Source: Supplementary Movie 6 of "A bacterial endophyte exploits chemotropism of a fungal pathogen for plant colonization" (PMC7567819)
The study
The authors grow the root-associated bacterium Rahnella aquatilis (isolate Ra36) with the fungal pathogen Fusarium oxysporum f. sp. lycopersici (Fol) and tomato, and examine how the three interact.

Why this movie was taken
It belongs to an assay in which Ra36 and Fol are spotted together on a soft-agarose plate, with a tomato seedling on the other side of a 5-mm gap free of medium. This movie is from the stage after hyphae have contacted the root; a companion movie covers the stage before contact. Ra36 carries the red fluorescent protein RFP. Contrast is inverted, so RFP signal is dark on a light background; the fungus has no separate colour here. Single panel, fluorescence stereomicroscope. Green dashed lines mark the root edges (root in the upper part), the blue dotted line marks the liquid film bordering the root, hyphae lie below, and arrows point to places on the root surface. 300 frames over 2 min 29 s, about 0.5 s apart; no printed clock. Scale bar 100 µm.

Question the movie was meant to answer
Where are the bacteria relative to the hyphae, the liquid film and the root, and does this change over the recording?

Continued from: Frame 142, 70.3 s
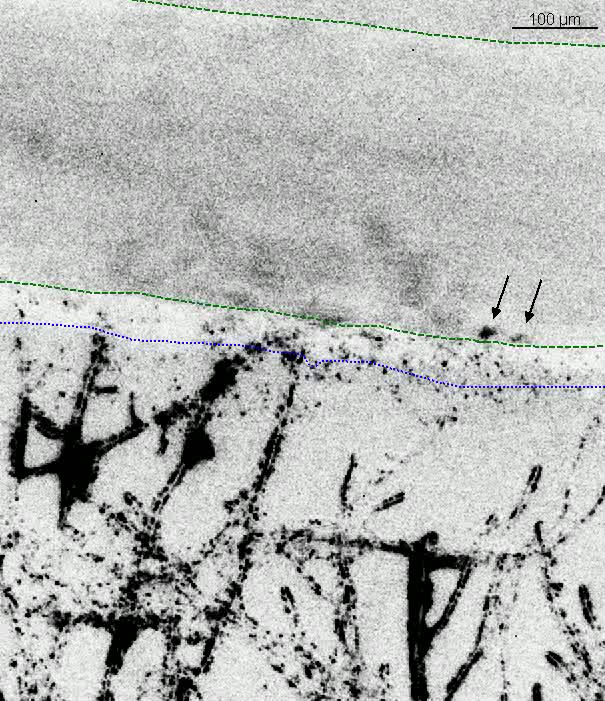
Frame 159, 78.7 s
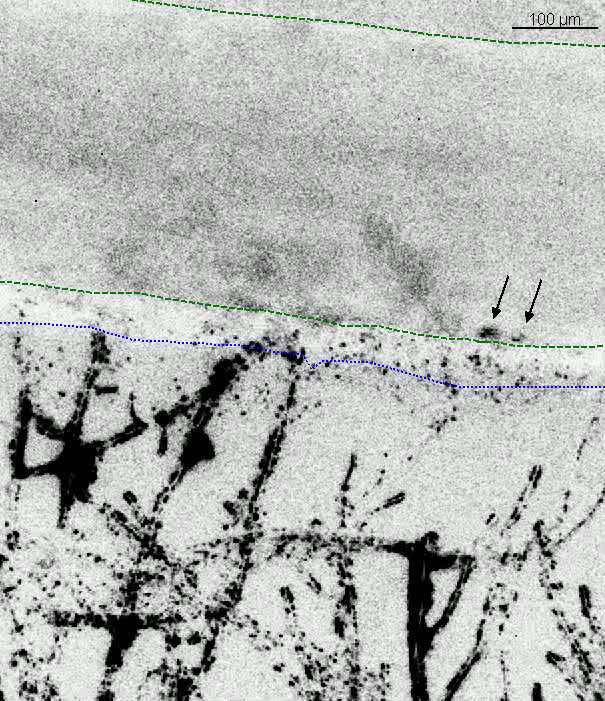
Ra36 keeps gaining at the first arrowed root site, held now for more than 40 s. The patch stays put while growing denser and changing from a compact spot to a flatter arc, as expected if cells are held in a surface pocket or attaching but still shift or exchange within it. The second-arrow patch dips around 76 s and recovers, weaker than the first. The gain also spreads beyond the arrows: from about 70 s soft patches strengthen just before them, and farther back two patches join into one oblique streak by 77 to 78.7 s. These are probably out-of-focus bacteria settling or spreading in thin surface liquid.

At the distant crossing, the thin chain toward the central hypha loosens by about 73 s. Cells outline a rounded pale space below, and by 77.2 s a sagging row rejoins the central hypha. By 78.7 s cells have scattered into the pale space. Along the cross-link, cells tighten into a thin line near the central hypha around 75.7 s, then loosen again, perhaps at a shifting liquid edge.

The large webs hold, and the root film shows no net gain.

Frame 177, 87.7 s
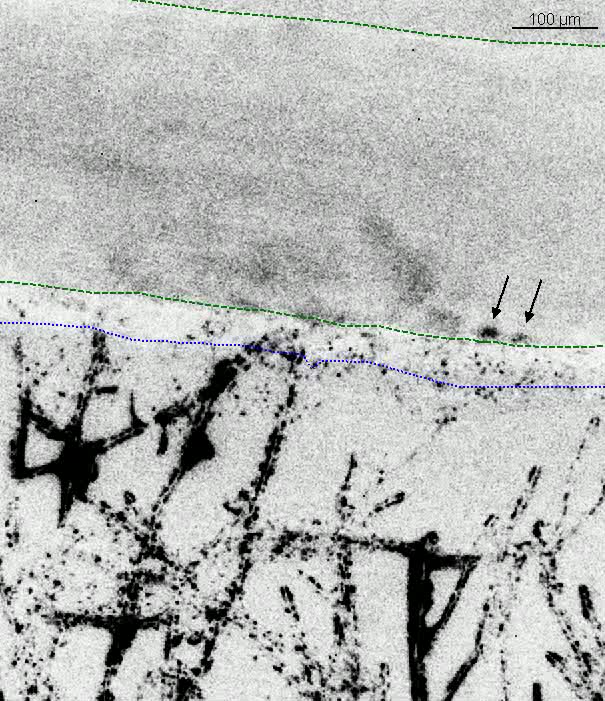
Ra36 keeps its hold at the first arrowed root site, now for about 50 s, while bacterial signal also gathers next to it. The first-arrow patch stays compact and in place at a steady, high level, which further favours cells held in a surface pocket or attaching over a passing visit. The second-arrow patch is smaller but strengthens from about 83 s. The soft patches between the lower end of the oblique streak and the arrows, present since the early 70s, darken around 83 to 85 s, and the streak itself gains up to about 80 s. These are probably out-of-focus cells in surface liquid, but the frames do not show whether they came along the root or from the film.

At the distant crossing, cells ringing the rounded pale space lose that outline by 87.7 s, and a loose chain rises to the central hypha. Along the cross-link, cells draw into a thin line by 83.2 s, then a looser band fills in along one side and bunches near the central hypha, as a mobile liquid edge or swimming could produce. The large webs keep their cores, and the root film shows no net gain.

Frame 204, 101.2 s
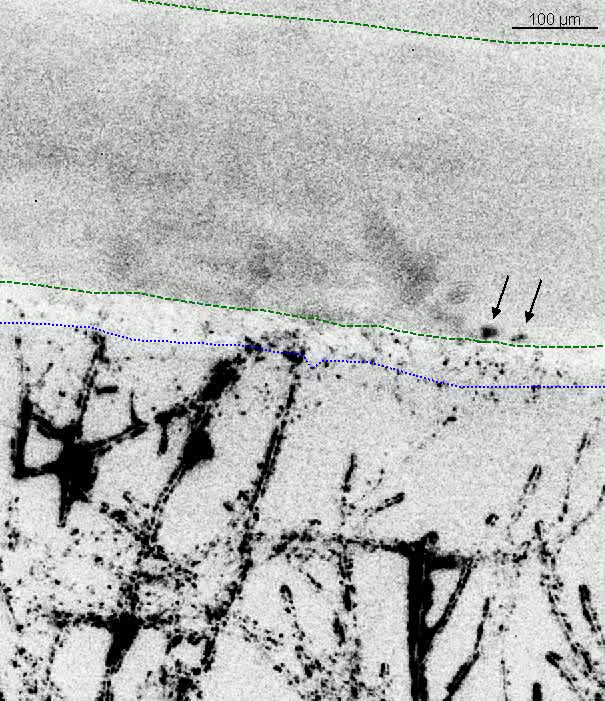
Ra36 now has its longest stay on the root: the first-arrow patch keeps the same compact position for another 13 s, more than a minute in all, at a level that varies but no longer climbs. The smaller patch at the second arrow dips slightly near 92 s, sharpens by 96.7 s and remains at 101.2 s. Such constancy favours attached cells or cells trapped in surface pockets, although exchange with the film could still maintain both. The oblique streak also persists, and a faint separate patch lies beside its lower end by 101.2 s, probably out-of-focus bacteria in thin surface liquid.

Along the central hypha, bacteria line both flanks more cleanly, leaving a pale core, as expected if a thin water sleeve confines them. At the distant crossing, a curved chain reaches this hypha by 92 to 97 s, then loosens, another irregular gathering. The lower web's side arms thin into separate cells, perhaps through drainage or departure, while its trunk holds. Countable spots in the root film are now about a third fewer than at the start; cells leaving, drying, fading RFP or focus could each contribute.

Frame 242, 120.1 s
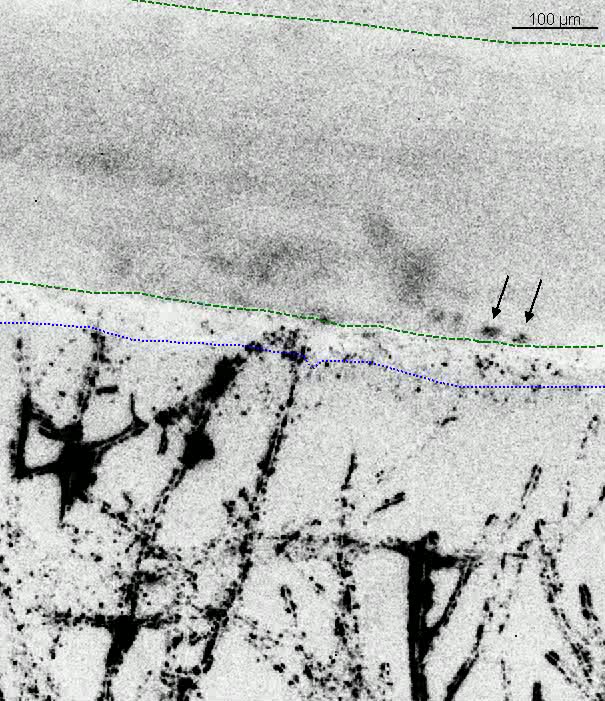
Ra36 keeps its hold at the first arrowed root site, now for more than 80 s, although the patch varies in density, peaking near 112 s, and is paler and flatter by 120.1 s. The second-arrow patch also stays, a little stronger than before, so its cells are retained or steadily replaced too.

Bacterial signal is also active farther back on the root. A soft patch appears well behind the film by about 102 s, is strongest around 107 to 110.6 s, then gives way by 113.6 s to a faint streak tens of micrometres nearer the arrows. A swimming group could cover that distance, though these may be different cells. The oblique streak separates into two clumps, and small patches lie between its lower end and the arrows, which suggests several wet pockets along the root.

Along the cross-link, the dense row loosens into separate cells, while the central hypha keeps paired rows around its pale core; drainage or departure could explain the thinning. The large webs hold, and the root film remains sparser than at the start.

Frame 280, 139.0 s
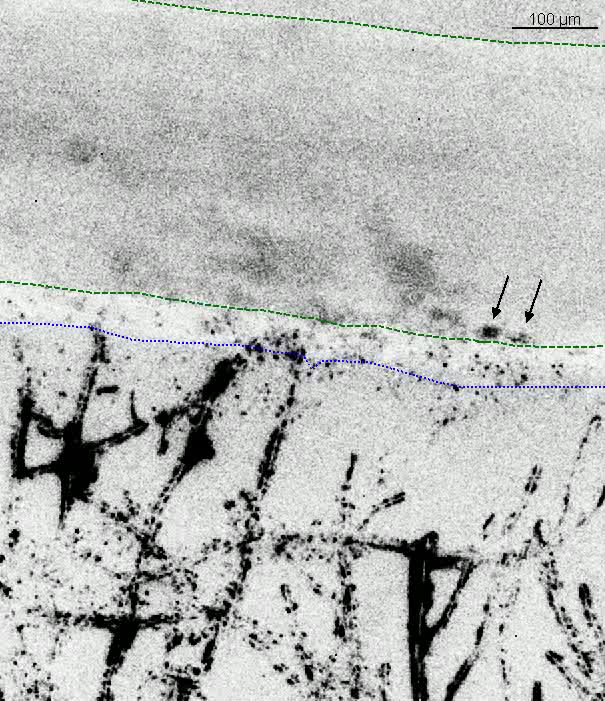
Ra36 keeps its hold at both arrowed root sites. The patch seen at the first arrow since about 33 to 36 s is again dark and compact, now more than 100 s in the same place. The second-arrow patch reaches its strongest near 124 s, drops by about a third within some 4 s, then partly recovers. Cells held in a surface pocket or attached there remain the best explanation, but this drop shows that part of the second group can leave, or move out of focus, quickly.

Well behind the film, a soft patch gathers from about 128 s, is most compact at 136 s and is fading by 139 s. It lies some 50 µm along the root from the one seen around 107 to 110 s, so it is probably another group in a nearby wet pocket. The oblique streak's upper clump fades while its lower clump stays.

Along the cross-link, cells tighten by 136 to 139 s into a narrower row toward the lower web, and a curved chain links the central hypha to the distant crossing. The neck of the large web loosens into separate cells. The root film stays populated without net gain.

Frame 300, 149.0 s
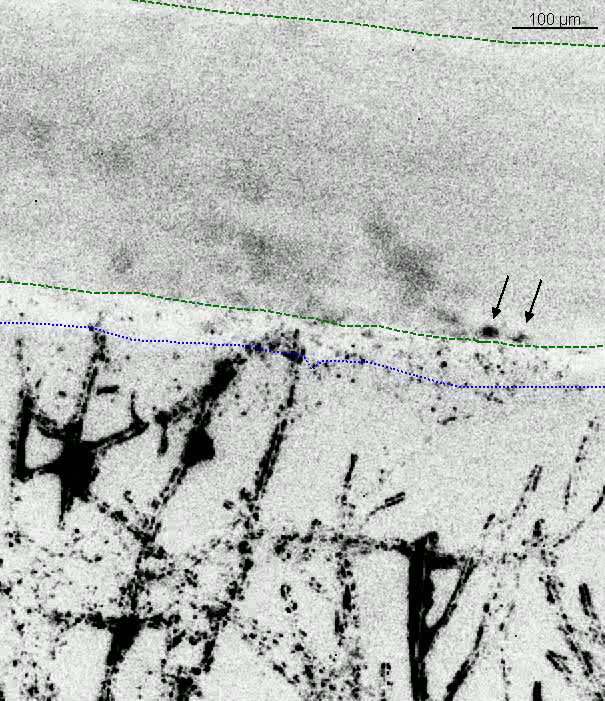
Ra36 ends the movie with both arrowed root sites occupied. The first-arrow patch, nearly two minutes in the same place, is at about its darkest, and the smaller one at the second arrow sharpens by 145.5 to 149 s. This favours attached or trapped cells, although exchange with the film could still maintain the patches. The patch just before the arrows stretches into a faint streak along the root edge, the oblique streak's upper clump partly returns, and faint patches reappear farther back, so bacteria probably keep moving through surface liquid.

At the distant crossing, the curved chain to the central hypha loosens into scattered cells. Along the cross-link, a thin line forms beside that hypha at 142.5 s, broadens, then leaves a cell-poor gap by 149 s, perhaps another liquid-edge shift.

Overall, Ra36 occupies hyphae, film and root surface throughout, with moving and held cells side by side on a fixed fungal scaffold. The lasting change is accumulation at fixed places on the root, while spots in the root film fall by about a third; no cell could be followed from hypha to root.

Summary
Ra36 accumulates at fixed places on the tomato root while remaining along a fixed scaffold of Fol hyphae. At 0 s, RFP-marked bacteria already line hyphae, pack the webs where hyphae meet, and populate the film bordering the root. In another fungus-bacterium pair, flagellated cells swim in the liquid layer on hyphae (PMC5780524). Here, many neighbouring spots change independently within half a second, which favours swimming, but about four in ten film spots are reoccupied 5 s later (chance about 4%), so some cells are held.

At the distant crossing and cross-link, cells irregularly line up between the same hyphae and scatter again within seconds (0.5–6.5, 13–21, 24–38 s and later). Shifting liquid edges or swimming along thin unlabelled hyphae could explain this.

On the root, early patches come and go (8–31 s). The second arrow gains signal at 22–25 s, dips near 31 s, and then stays. The first arrow rises from about 33 s, steeply to 50 s and more slowly to about 110 s, and holds to 149 s. Soft patches farther back grow from about 18 s, forming an oblique streak by 77–79 s. Meanwhile hyphal coats thin and countable film spots fall by about a third.

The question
The movie answers much of it. Ra36 lies along hyphae, in liquid between them, and in the root film from the first frame. Root-surface signal does change: both arrowed sites are faint at 0 and 17.4 s and clearly marked at 45.8, 78.7 and 149 s, strongest at the first arrow. The gain is a build-up over tens of seconds, against a root background that fades by about 14%, so it is not a general brightening. This fits bacteria reaching the root surface from the film. The transfer itself is not shown: no cell could be followed from hypha to film to root, and attachment, trapping and exchange remain indistinguishable.

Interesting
First, rows at the crossing gather and scatter within seconds, without a regular cycle, while the outer limit of the occupied area there shifts by only about 10 µm. Bursts of swimming along fixed tracks may explain this as well as jumping menisci; I am unsure which. Imaging the liquid with a dye and inert beads, beside a non-motile Ra36 mutant at higher frame rate, would separate them.

Second, two sites about 35 µm apart on the root edge fill at different times and rates, and patches farther back grow too. The root may offer local traps, such as grooves between epidermal cells, or sites favouring adhesion or attraction by exudates. The accumulation is clear; its cause is a guess. Bleaching a patch and watching recovery would distinguish held cells from exchange; confocal imaging would show the site.

Third, film spots decline as root signal grows, whereas spot counts in the companion movie before contact stay level over 76 s. Bacteria might be redistributing to the root, but drainage, bleaching or focus could explain it; my confidence is low. Cell counts through depth, with constant humidity and a bleaching control, would test this.

